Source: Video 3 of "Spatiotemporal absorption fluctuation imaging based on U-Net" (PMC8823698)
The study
The authors film blood flow in living 2.5-day-old chicken embryos and train a neural network (U-Net) to make vessel maps from short runs of raw frames, using both absorption differences in space and their fluctuation over time.

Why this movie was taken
It is raw, unprocessed input for a test of how many frames (8, 16 or 32) are needed for a vessel map. No dye or label is used. The embryo is lit with low-coherence 540 nm light, which red blood cells absorb more than the background tissue fluid, so red cells look dark on a light background. Single grayscale panel with black padding at both sides. Stated general settings: 500 frames per second, 100 µs exposure, 256 × 256 pixels, field about 0.83 × 0.83 mm. Playback speed is not stated; no clock or scale bar is visible in the first and last frames.

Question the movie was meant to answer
How do red blood cells move through the vessels across the field of view, and does the flow differ between vessels?

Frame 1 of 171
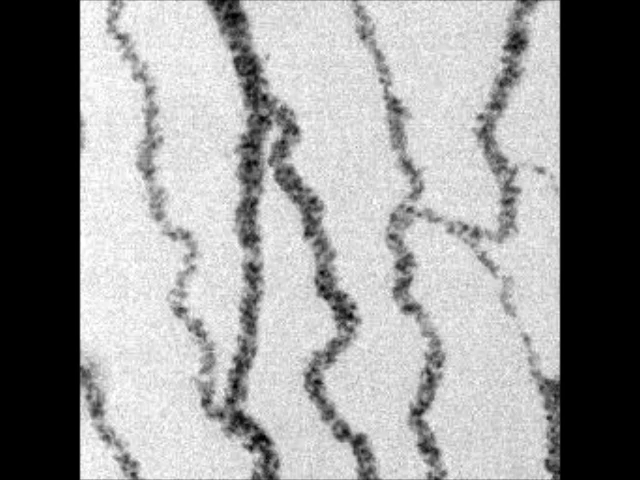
This is the blood circulation of a 2.5-day chick embryo, probably the yolk-sac plexus, where a recently started heart drives primitive red cells through a network still being remodelled from a capillary mesh into arteries and veins. These cells are known to be nucleated, rounded and rich in haemoglobin, which absorbs 540 nm light; plasma and vessel wall barely absorb, so each lumen is visible only where red cells fill it. The experiment will follow how those cells travel, and whether connected vessels carry them differently.

At this instant all the main channels contain blood, but unevenly. The widest trunk, roughly 40 µm across if the stated field applies, holds overlapping cells that merge into a dense column. It connects with a winding neighbour near its upper end and with a slender vessel further down. In that slender vessel, and in the bridge linking the two vessels on the other side, cells are sparse enough to leave plasma gaps, and the thinnest branch, leading toward a densely filled vessel at the field edge, is only intermittently marked. Its paleness could mean fewer cells or simply a shallower lumen. Direction and speed cannot be read from one frame, so whether each junction splits or merges flow remains open.

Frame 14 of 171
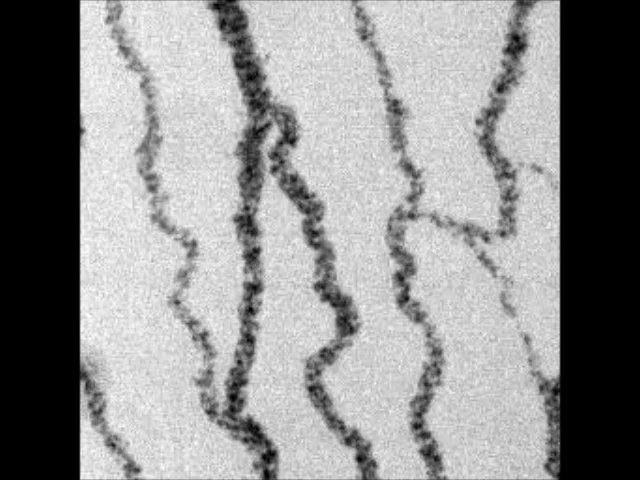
The embryo's blood is in a slow phase of its flow, yet its direction is already clear. Red cells in the trunk below the fork and in the winding neighbour drift away from the fork by about 25 µm, two to three cell diameters, and cells in the upper trunk approach it. The fork therefore divides one incoming stream, and the trunk supplies both daughters. Near the winding vessel's far end a rounded body moves along with the rest; it is wider than the single cells around it, so it may be a small cluster.

Flow differs between vessels, though not between these two. On the other side, cells in the dense vessel advance only about half as far, and those in the thinner vessel hardly move. The bridge's cells travel as far as the trunk's, toward the thinner vessel, so most of the blood in the stretch below probably arrives through the bridge. Cells in the thinnest branch stay in place.

The vessel outlines hold their shape, so the changing texture reflects cell transport. All through-going vessels are slowest together near frame 8 and begin to quicken in the last two or three frames, which points to driving pressure that has just started to rise.

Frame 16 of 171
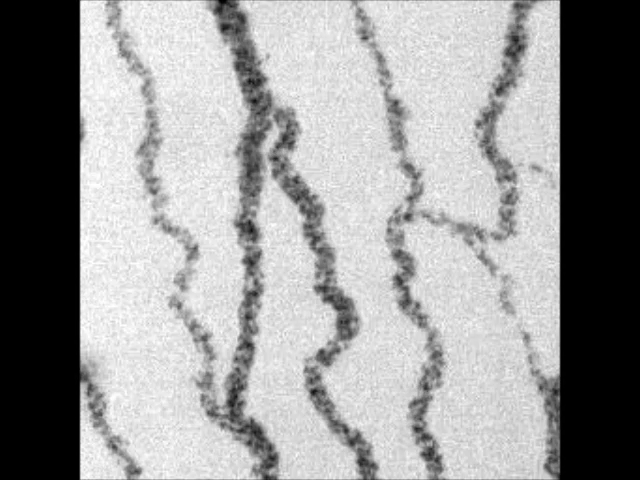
The embryo's circulation is speeding up. In only two frames red cells in the trunk advance about 10 µm, one cell diameter, some four times their pace at the slowest point of the previous interval. Cells in the bridge move as far, and those in the winding vessel a little less; a dense group leaving its wide bend slides toward the next turn. Because separate channels quicken together, the likely cause is rising driving pressure, not a change in any one vessel.

In the slender vessel, cells edge past a sharp bend toward the trunk. That makes its lower junction a probable confluence, so the trunk gives up blood at the fork and then gains some downstream. Such splitting and rejoining is typical of a plexus not yet sorted into a simple arterial or venous tree.

The thinner vessel's cells hardly move even now. In the thinnest branch, cells may be starting to shift toward the bridge, but the step is too short to be sure. No through-going vessel reverses or visibly changes width.

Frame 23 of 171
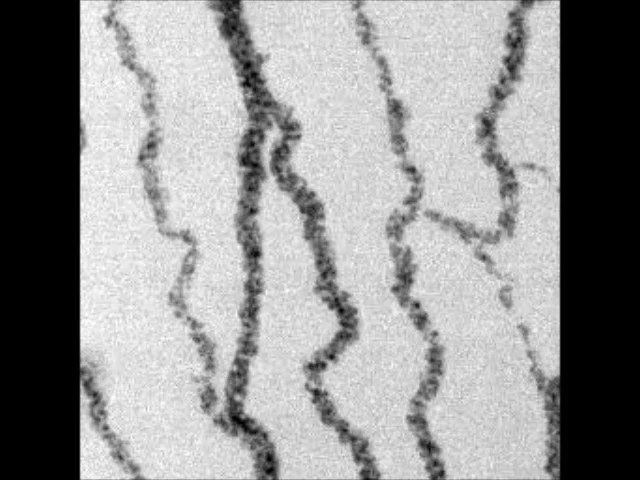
The embryo's heart is probably delivering a pressure pulse, because blood now moves several times faster than in the opening frames. Red cells in the trunk and the bridge advance about 45 µm, more than four cell diameters, with the greatest pace near frame 19 and a slight easing afterward. Cells in the winding vessel cover about 35 µm as a dense group moves into the second bend behind a travelling plasma gap, so the trunk is the faster of the two daughters.

The pulse also reveals flow in the thinnest branch. Its cells, including a rounded body midway, step about 12 µm from the field-edge vessel toward the bridge, so this link brings blood into the bridge.

At the fork, cells form an almost continuous stream into the winding vessel, and the slender vessel carries a plasma-rich stretch through its sharp bend. Cell filling therefore varies as cell-rich and cell-poor stretches pass, probably because upstream branch points share out cells unevenly. The bridge shows a plasma gap where it meets the thinner vessel. A fine side branch on the dense vessel becomes more fully outlined as its cells move toward that vessel, so it is a small tributary; its lumen appears only when occupied, and nothing has opened.

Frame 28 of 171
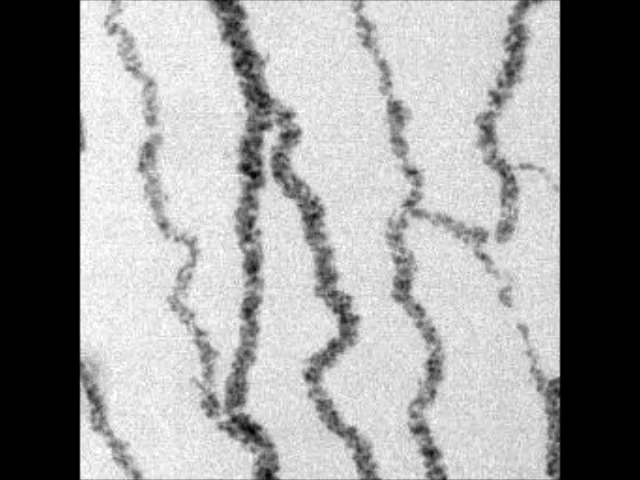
The embryo's pressure pulse is fading, and red cells slow together in the separate channels. Trunk cells still advance about 22 µm, but their step per frame falls by about a third within these five frames.

The bridge continues to carry cells from the densely filled vessel to the thinner one. Its column advances about two cell diameters, closing the plasma gap at the thinner vessel while a new gap opens behind it at the dense vessel. The bridge therefore drains one channel into the other, and the stretch below receives two streams.

The thinnest branch behaves differently. Its isolated cells, including the rounded body midway, have almost stopped after their step toward the bridge. A small pressure difference between its ends, or a narrow lumen, would let cells move clearly only when pressure is high.

At the trunk's lower confluence, the dense cluster moves on downstream and a cell-poor band takes its place. The clearest contrast is between the moving bridge and this slow branch that joins it.

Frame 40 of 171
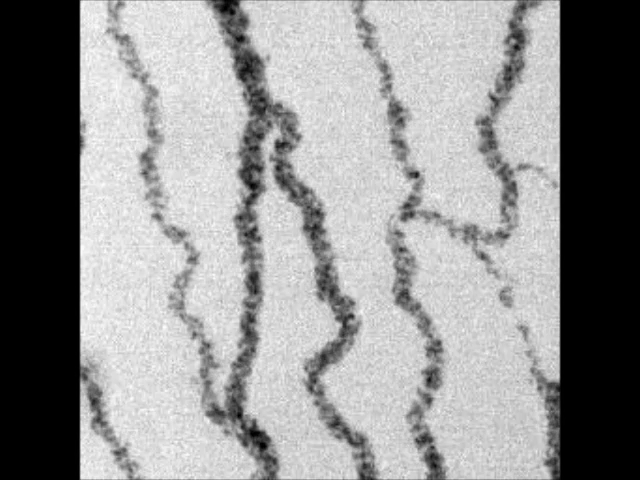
The embryo's blood flow slows to a near pause. Red cells in the trunk advance about two cell diameters, most of it early; by frame 37 they move at roughly a fifth of their fastest pace, near frame 19. The winding vessel, bridge and dense vessel slow together. A simultaneous slowdown in separate channels points to falling driving pressure, probably between heartbeats, and not to a local obstruction. An earlier lull near frame 8 makes a repeating beat likely.

Before the slowdown, cells from the dense vessel enter the bridge and fill its plasma gap, supporting its flow direction and showing that the gap was a passing cell-poor stretch. At the lower confluence, trunk cells also close the gap behind the departing cluster, while the slender vessel's cells meet them, strengthening the case for merging flow.

The bridge's thinnest branch rests during this lull, with its rounded body in place. It moved when flow was fast, so it is not blocked; the low pressure between pulses is probably too weak to drive cells through it.

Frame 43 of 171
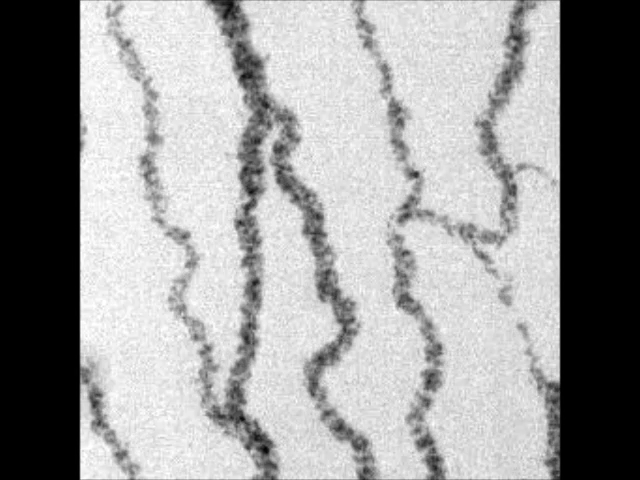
The embryo's circulation is picking up again. Red cells in the trunk advance about one cell diameter in three frames, and each step is longer than the last, reaching roughly three times the pace of the lull. The winding vessel, bridge and dense vessel quicken with it, as expected if the next heartbeat is raising driving pressure.

In the winding vessel, a small plasma gap becomes clearer just beyond the second bend as the cells ahead draw slightly away from the dense group behind. That is probably uneven spacing in a continuing stream, since the lumen keeps its course and width. The thinnest branch's rounded body has barely begun to move.

The two lulls, near frames 8 and 37, lie 29 frames apart. At the stated 500 frames per second that is only 58 ms, while chick embryos near this stage have hearts beating about 75 to 110 times a minute [PMC4019654], or once every 0.55 to 0.8 s. The played frames are therefore probably spaced some ten times more widely than the recording rate, so the cycle can be a real heartbeat.

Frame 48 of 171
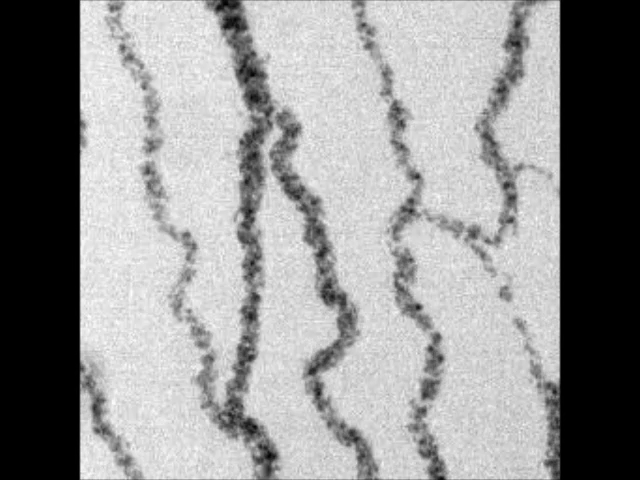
The embryo's heart is delivering a second pulse. Red cells in the trunk race forward about 33 µm in five frames, with the peak near frame 47, 28 frames after the previous peak, so the fast and slow phases repeat as a heartbeat would. Cells in the winding vessel cover about 25 µm and those in the slender vessel about 20 µm, so the trunk carries the fastest stream of the three.

At the fork, the cells that joined trunk and winding vessel move past the mouth, and a paler, cell-poor notch follows them. A branch fed from the edge of a dense stream probably receives cells in bursts, which would explain the plasma gaps seen downstream.

The bridge keeps draining toward the thinner vessel: its cells advance two to three diameters, the end at the dense vessel thins out, and cells begin to fill the pale stretch just below the junction. The thinnest branch moves again with this pulse, its cells stepping toward the bridge by up to about one diameter. Their motion is therefore pulsed, with little between beats.

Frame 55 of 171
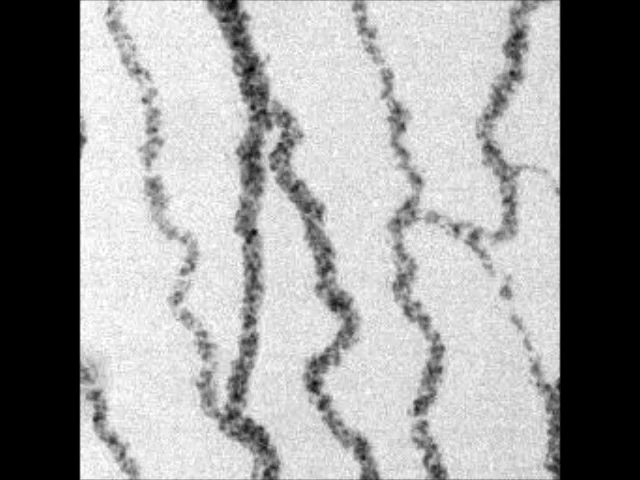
The embryo's second pulse is past its peak, and blood still moves quickly while it slows. Red cells in the trunk travel almost 40 µm over these seven frames, about four diameters, but their step per frame falls by roughly a third. The other through-going channels slow with it.

New cells from the trunk fill the cell-poor notch at the mouth of the winding vessel. The notch was therefore a passing gap, which fits bursty cell entry at the fork. Downstream, that vessel carries a dense group into its second bend, with paler plasma behind.

Plasma gaps in the slender vessel and far below the bridge each shift nearly three cell diameters, and the slender vessel's gap travels toward the trunk, strengthening the case for merging flow. The bridge still drains the dense vessel: cells round that vessel's corner, while a rounded cell nears the opposite junction. In the thinnest branch, cells complete their step toward the bridge and begin to settle, so this link responds to the same pulse but moves only a small fraction as far.

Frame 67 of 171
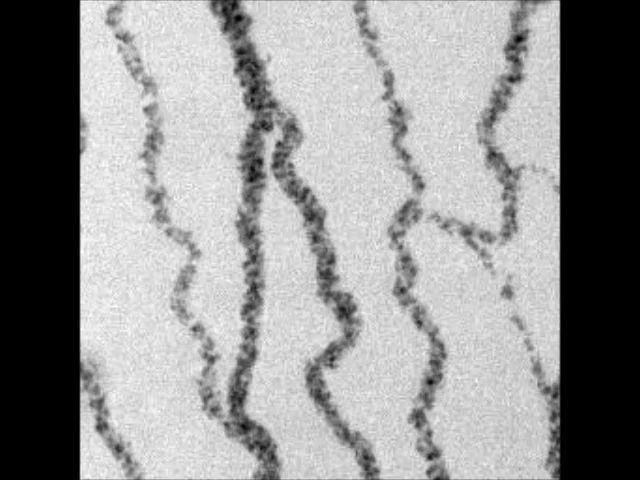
The embryo's circulation sinks into another lull. Red cells in the trunk advance about 29 µm over these twelve frames, less than they covered in the seven before, and are slowest near frame 64. That is 27 frames after the last lull, and the other channels slow together, so falling pressure between heartbeats is now the best explanation. The dense group at the winding vessel's wide bend creeps around it, and cells far below the bridge slide on to close the plasma gap ahead.

The bridge still drains toward the thinner vessel. Its leading rounded cell appears to enter that vessel, leaving plasma at the junction while cells behind it close up from the dense vessel's side. Cells therefore join the receiving stream intermittently, as they do at the fork.

At the lower confluence, a small cell-poor break may separate the slender vessel's cells from the trunk's stream, so its contribution is probably intermittent too. The thinnest branch rests again, with its rounded body in place, as it did in the previous lull.

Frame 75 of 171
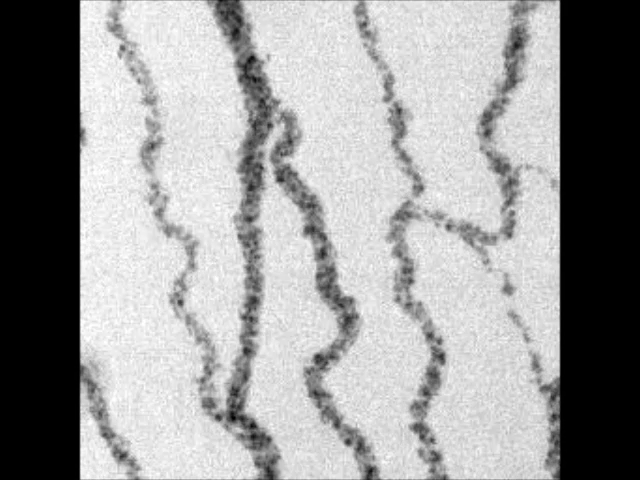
The embryo's heart is delivering a third pulse. Trunk cells creep for the first frames, then lengthen their step about fourfold and cover about 36 µm by the end. A well-marked dark cell far below the bridge and the dense group in the winding vessel's wide bend follow the same course, holding back at first and advancing mainly in the later frames. This is the third such rise at a nearly constant spacing of about 28 frames, so the flow is pulsatile.

In the bridge, new red cells fill the plasma gap and reach the thinner vessel, supporting persistent drainage with intermittent cell entry. Slender-vessel cells also close up at the trunk confluence. Just past the fork, a paler stretch follows departing cells into the winding vessel, consistent with uneven cell entry.

The thinnest branch answers this pulse as well. Its rounded body shifts a few micrometres toward the bridge, and cells nearer the field-edge vessel move about one diameter the same way. The surrounding vessel walls stay still, so the cells themselves are moving.

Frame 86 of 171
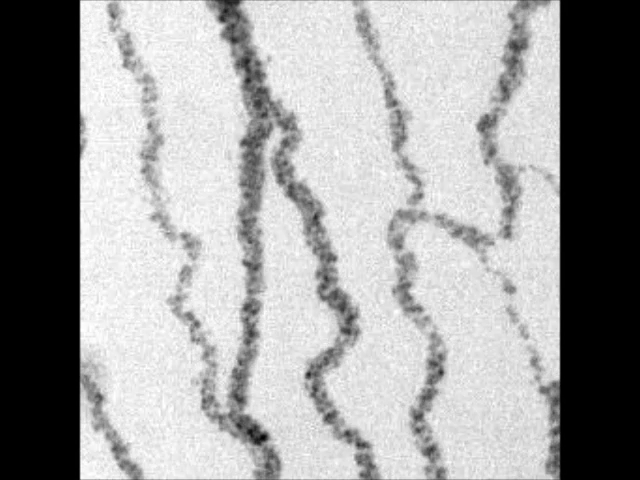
The embryo's third pulse peaks near frame 76 and then fades. Trunk cells travel about 60 µm over these eleven frames, but their step more than halves by the end. A dense group of red cells at the trunk's lower confluence moves about four diameters into the outflow, while the slender vessel's cells follow close behind. If each beat lasts 0.55 to 0.8 s, as in similar embryos, the trunk's fastest flow is roughly 0.25 to 0.35 mm/s, within the range measured in other chick yolk sacs [PMC4019654].

The bridge now dominates the supply of cells at its junction: its stream curves unbroken into the vessel below, while the other inflow ends in a plasma gap just short of it. Later, a gap also opens where the dense vessel feeds the bridge, as at frame 28, so cell entry is again uneven while drainage continues.

At the fork, trunk cells refill the pale mouth of the winding vessel. The thinnest branch finishes a short step toward the bridge and then slows almost to rest.

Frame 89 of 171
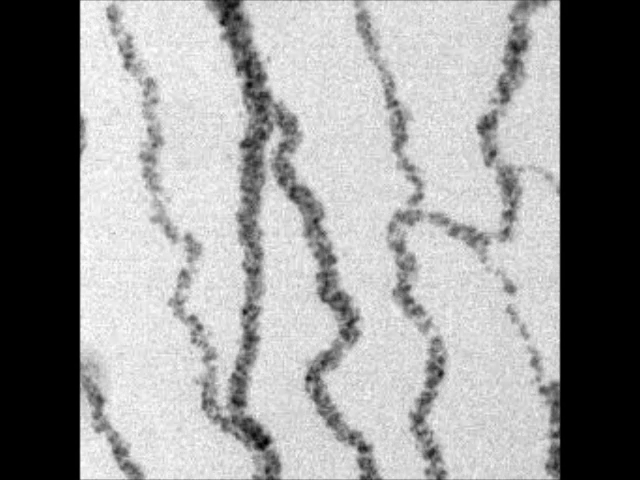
The embryo's flow keeps easing after the third pulse. At the trunk's lower confluence, the dense group of red cells advances about one diameter into the outflow, and trunk cells cover a similar distance at well under half of their peak pace. In the winding vessel, cells shift by less than a diameter around the wide bend.

The clearest change is at the bridge's two ends. Cells from the dense vessel begin to round the corner and narrow the entry gap, while at the other end a small plasma break appears behind the cells turning into the vessel below. The thinner inflow's cells now nearly reach that junction, so both inlets can supply cells in uneven bursts, although the thinner vessel itself flows far more slowly than the bridge.

The thinnest branch's rounded body is at rest, as expected for this slow part of the beat.

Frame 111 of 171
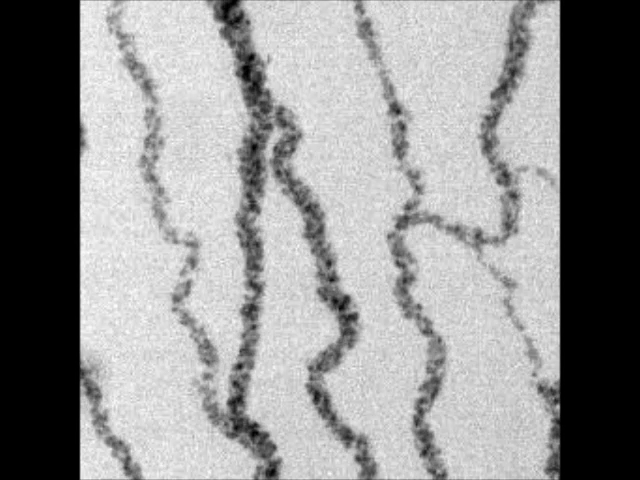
The embryo's circulation passes through a lull and then a fourth pulse. Red cells are slowest near frame 94, quicken from about frame 98 and move fastest near frame 103, some 28 frames after the previous peak, before easing again. Trunk cells travel about 90 µm in all, roughly nine diameters. At the peak they advance most of a diameter per frame, which makes individual cells hard to follow by eye, but the motion stays smooth and forward.

The thinnest branch takes another step with this pulse. Its rounded body moves about 7 µm into the elbow above it and flattens there, while the cells behind it move 10 to 14 µm and close up into a thin file. They come from the field-edge vessel toward the bridge. This is the same slow stream that moved with each earlier pulse.

Cells also close the bridge's entry gap, while the thinner vessel's stream reaches the junction. The bridge's column looks narrower, which may reflect looser packing of the cells entering it.

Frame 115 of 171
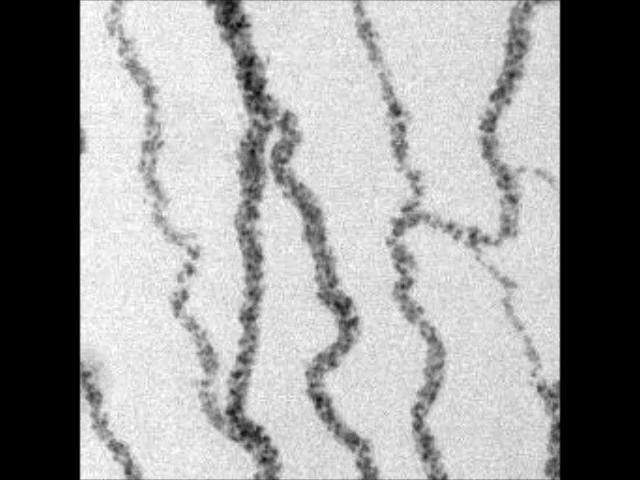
The embryo's fourth pulse is fading. In the trunk, a dark cell above the lower confluence advances by one to two diameters, and each step is a little shorter than the one before. Cells between the slender vessel's two sharp bends and those in the winding vessel move slightly less, about 12 µm. A group at the winding vessel's wide bend also moves on, and cells near the wall on such a curve may lag behind the rest.

The bridge and the slender vessel now carry cells in loose files with plasma between them, consistent with uneven cell entry upstream.

The thinnest branch still contains the file that moved in with the pulse, but the arrangement barely changes, including a cell near its midpoint. Flow there again depends on the high-pressure part of the beat.

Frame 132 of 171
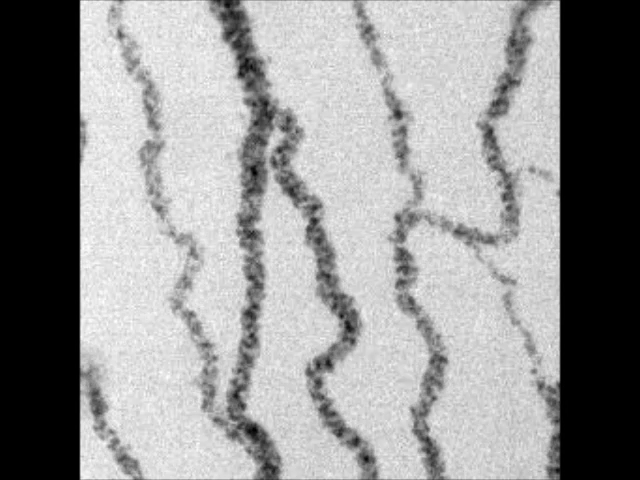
The embryo's heart delivers a fifth pulse after a lull. Until about frame 125 red cells creep, slowest near frame 122: below the bridge, leading cells draw ahead and open a plasma gap that then barely shifts, while the winding vessel's dense group lingers in its wide bend. Flow then climbs smoothly to a peak near frame 131, new cells replace that gap, and the patterns in the bridge and slender vessel are carried several diameters on. Because separate vessels rise together, the cause is a rise in driving pressure, not a local change in resistance.

This peak follows the last by 28 frames, the same spacing as before. Such regularity fits successive heartbeats once the played frames are taken to be spaced more widely than 2 ms. The smooth rise gives no sign of skipped frames at this point.

The thinnest branch's cells keep their order but step together toward the bridge by up to about 6 µm, so this pulse also moves blood there.

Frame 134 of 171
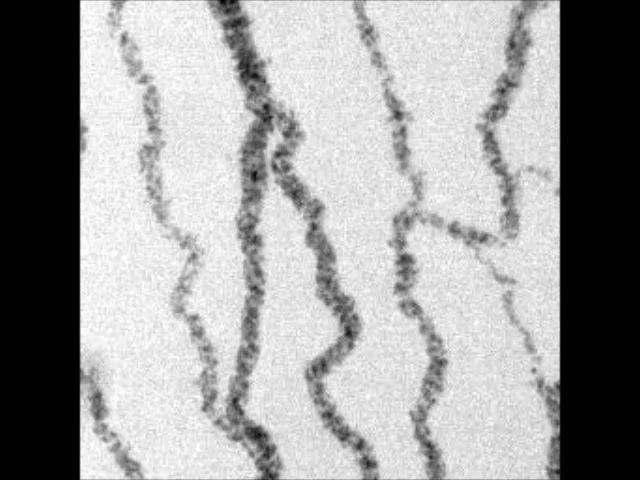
The embryo's blood is at the top of its fifth pulse. In two frames red cells in the trunk advance about 13 µm, more than a cell diameter, and those in the winding vessel about 10 µm; cells far below the bridge move almost as far. The step is only just beginning to shorten, so the pulse is still passing through the network.

The bridge still drains toward the thinner vessel. Its dark cells advance about one diameter while plasma gaps open behind them at the dense vessel's corner and in the bridge's leading end. Small gaps also widen at the first turn below and at the slender vessel's second sharp bend, consistent with uneven cell spacing. The thinnest branch's cells shift only a micrometre or two toward the bridge, so even at the height of a pulse its flow is a small fraction of its neighbours'.

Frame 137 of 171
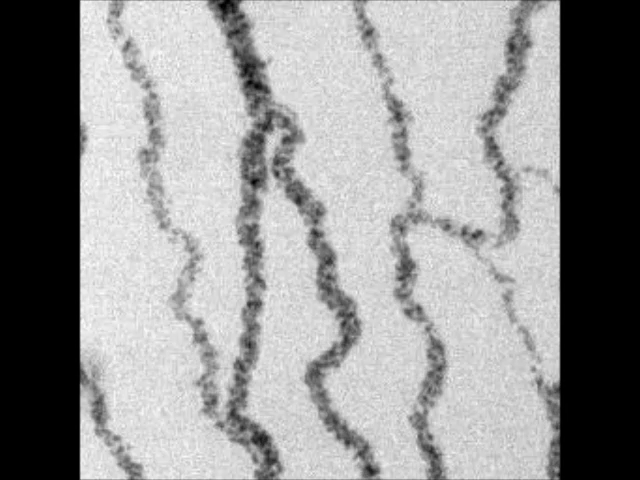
The embryo's flow remains fast just after the pulse peak, with its pace beginning to ease. A dark red cell in the trunk below the fork slides nearly two diameters downstream in these three frames, while cells in the winding vessel cover about 13 µm and those in the bridge about 15 µm.

At the fork, cells form a curved but loose stream from the trunk into the winding vessel's first turn, so it is still being supplied.

The bridge's dark cells move on toward the thinner vessel, widening the plasma gap behind them, while cells rounding the dense vessel's corner have yet to close it. At the other junction, cells from the bridge and the thinner vessel now meet, supporting two inlets to one outflow. Below it, cells fill the gap at the first turn and another opens just ahead, probably from uneven cell entry upstream.

The thinnest branch's cells creep toward the bridge by only a few micrometres.

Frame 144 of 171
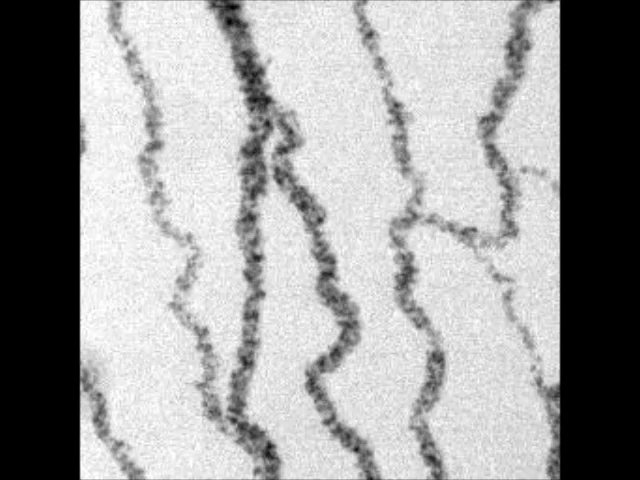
The embryo's fifth pulse is dying away. Red cells in the trunk advance about 26 µm, two to three diameters, while their step falls by almost half; the winding vessel, slender vessel and bridge slow alongside it.

Cells from the dense vessel have now rounded its corner and closed most of the bridge's entry gap, which again shows a passing shortage of cells in a lumen that stays open. Its supply is persistent but uneven. Below the bridge, leading cells move through the first turn and a pale gap slides downstream ahead of them, so cell spacing is carried along the outflow.

In the winding vessel, a dense group moves down toward a thinner-looking, cell-poor stretch, while the stream at the fork loosens and plasma shows at the branch mouth. Probably the trunk is again sending fewer cells into that branch, as at frame 48. At the lower confluence, slender-vessel cells close up against the trunk's stream.

The thinnest branch's cells slow almost to rest after their step toward the bridge, and a small break appears near its junction with the bridge.

